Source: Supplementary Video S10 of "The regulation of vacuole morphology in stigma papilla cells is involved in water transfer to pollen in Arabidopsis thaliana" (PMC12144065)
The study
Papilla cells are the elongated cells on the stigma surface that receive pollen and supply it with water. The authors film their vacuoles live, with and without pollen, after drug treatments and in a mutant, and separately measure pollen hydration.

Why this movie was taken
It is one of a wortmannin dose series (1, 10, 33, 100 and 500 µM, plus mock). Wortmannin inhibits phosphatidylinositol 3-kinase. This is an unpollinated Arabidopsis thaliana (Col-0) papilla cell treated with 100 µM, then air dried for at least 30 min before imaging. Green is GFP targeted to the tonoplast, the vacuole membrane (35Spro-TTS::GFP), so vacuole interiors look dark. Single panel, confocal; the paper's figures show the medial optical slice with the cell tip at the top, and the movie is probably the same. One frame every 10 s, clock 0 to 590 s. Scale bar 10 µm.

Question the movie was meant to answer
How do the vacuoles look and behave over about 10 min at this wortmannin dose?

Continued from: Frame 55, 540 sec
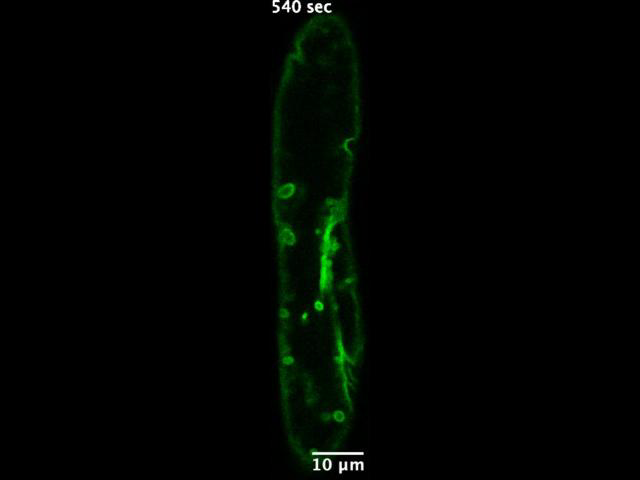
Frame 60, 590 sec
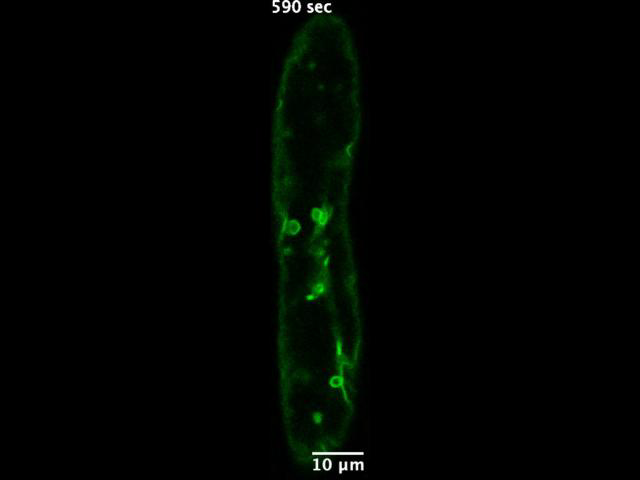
The tonoplast bundle beside the basal pocket breaks up in this slice, ending its long draw toward the tip. It sprouts a finger and an attached ring by 550 s, then bunches into lobes above a paired-membrane tubule at 560 s. By 570 s the roughly 20 µm structure has given way to bulbs and specks. Lost tension and beading, or departure from the slice, could explain this; fission is unproven. Its forked lower strand stays put, again suggesting anchorage.

A faint compartment in the upper lumen probably travels about 27 µm toward the base from 550 s, sharpening into a ring and slowing before it touches another bulb at 590 s with outlines distinct. At roughly 0.7 µm/s, actomyosin streaming is plausible. Near the base, a ring slides 6–7 µm the opposite way and stops against the forked strand.

The notch near the tip is gone by 560 s, so its persistence was brief. The movie ends with vigorous remodelling around an open main vacuole and no clear fusion; wortmannin's contribution requires the mock comparison.

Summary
This papilla stores most of its water in one large vacuole, whose tonoplast the cytoplasm folds into strands, sheets and bulbs. TTS::GFP shows this lumen open nearly from tip to base from 0 to 590 s, while the membrane inside it reshapes within each 10 s step. Remodelling centres on a mid-cell cluster and a basal pocket, probably cytoplasmic.

The cluster extends a bridge toward the opposite flank by 50 s, then becomes a chain of bulbs by 110 s. By 190–200 s a beaded strand along that flank reaches the pocket. Bulbs later touch repeatedly yet stay distinct (220–310 s). Compartments near the base that suggested fusion became wedges rooted in the flank tonoplast (340 and 510 s). Beside the pocket, a bundle collapses by 390 s, regathers by 450 s, is drawn tipward until about 520 s, and breaks up in this slice by 570 s. Varying tension and actomyosin streaming probably drive this, though movement through the slice contributes.

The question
In this cell, at 100 µM, a large main vacuole persists with elaborate internal membranes (0, 110, 190, 450 and 590 s). They stay motile throughout: strands form and disappear, bulbs and tubules appear to interconvert, and some structures shift about 7 µm in 10 s (440–450 s). The dose therefore neither halted tonoplast motion nor left a smooth, simple vacuole. From about 200 s the mid-cell cluster gives way to more scattered bulbs, but one slice cannot show whether they are free. No fusion or fission is established.

The mock movie, matched by file order, also shows restless strands and sheets. Its bright internal membranes overlap by about half from one frame to the next, much as here, whereas those in the 500 µM movie overlap by about 80% and hardly move. Compared with mock, this cell shows more separate bulbs and a clearer lumen, but it is also wider. With one cell per condition and unknown display scaling, a drug effect on shape is only a suggestion; a loss of speed at 100 µM is not evident.

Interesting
First, bulbs meet without visibly merging (220–310, 590 s). Wortmannin makes vacuoles fuse in zig-1 mutant seedlings (PMC5181587), but that need not apply here. Bulbs in other Arabidopsis cells are multilayered folds continuous with the main tonoplast, and some may be promoted by GFP sticking to itself (PMC4411111). Bulb walls here are 2–3 times brighter than the peripheral tonoplast, which fits layering, yet the pocket's arch is about as bright, so brightness does not settle it. I am confident about the contacts, not their topology. Fast 3D imaging with cytosolic and vacuole-lumen markers, and a non-dimerizing GFP, would tell.

Second, bulbs and tubules seem interchangeable, and strands gather and unzip (130–170, 350–390 s), suggesting that actin tension sets membrane shape. Confidence is moderate, because tilt can mimic this. Imaging actin with the tonoplast, then adding latrunculin B or a myosin inhibitor, would test it.

Third, the tipward lumen stays nearly free of membrane, apart from small flank folds, until a notch forms at 430 s and dim compartments cross it from 550 s, while the bounded basal pocket narrows and is no longer distinct at the end. Cytoplasm, perhaps with the nucleus, may be redistributing. Confidence is low, since slice drift could explain it. Nuclear and cytosolic markers in volume imaging, with mock cells, would test this.

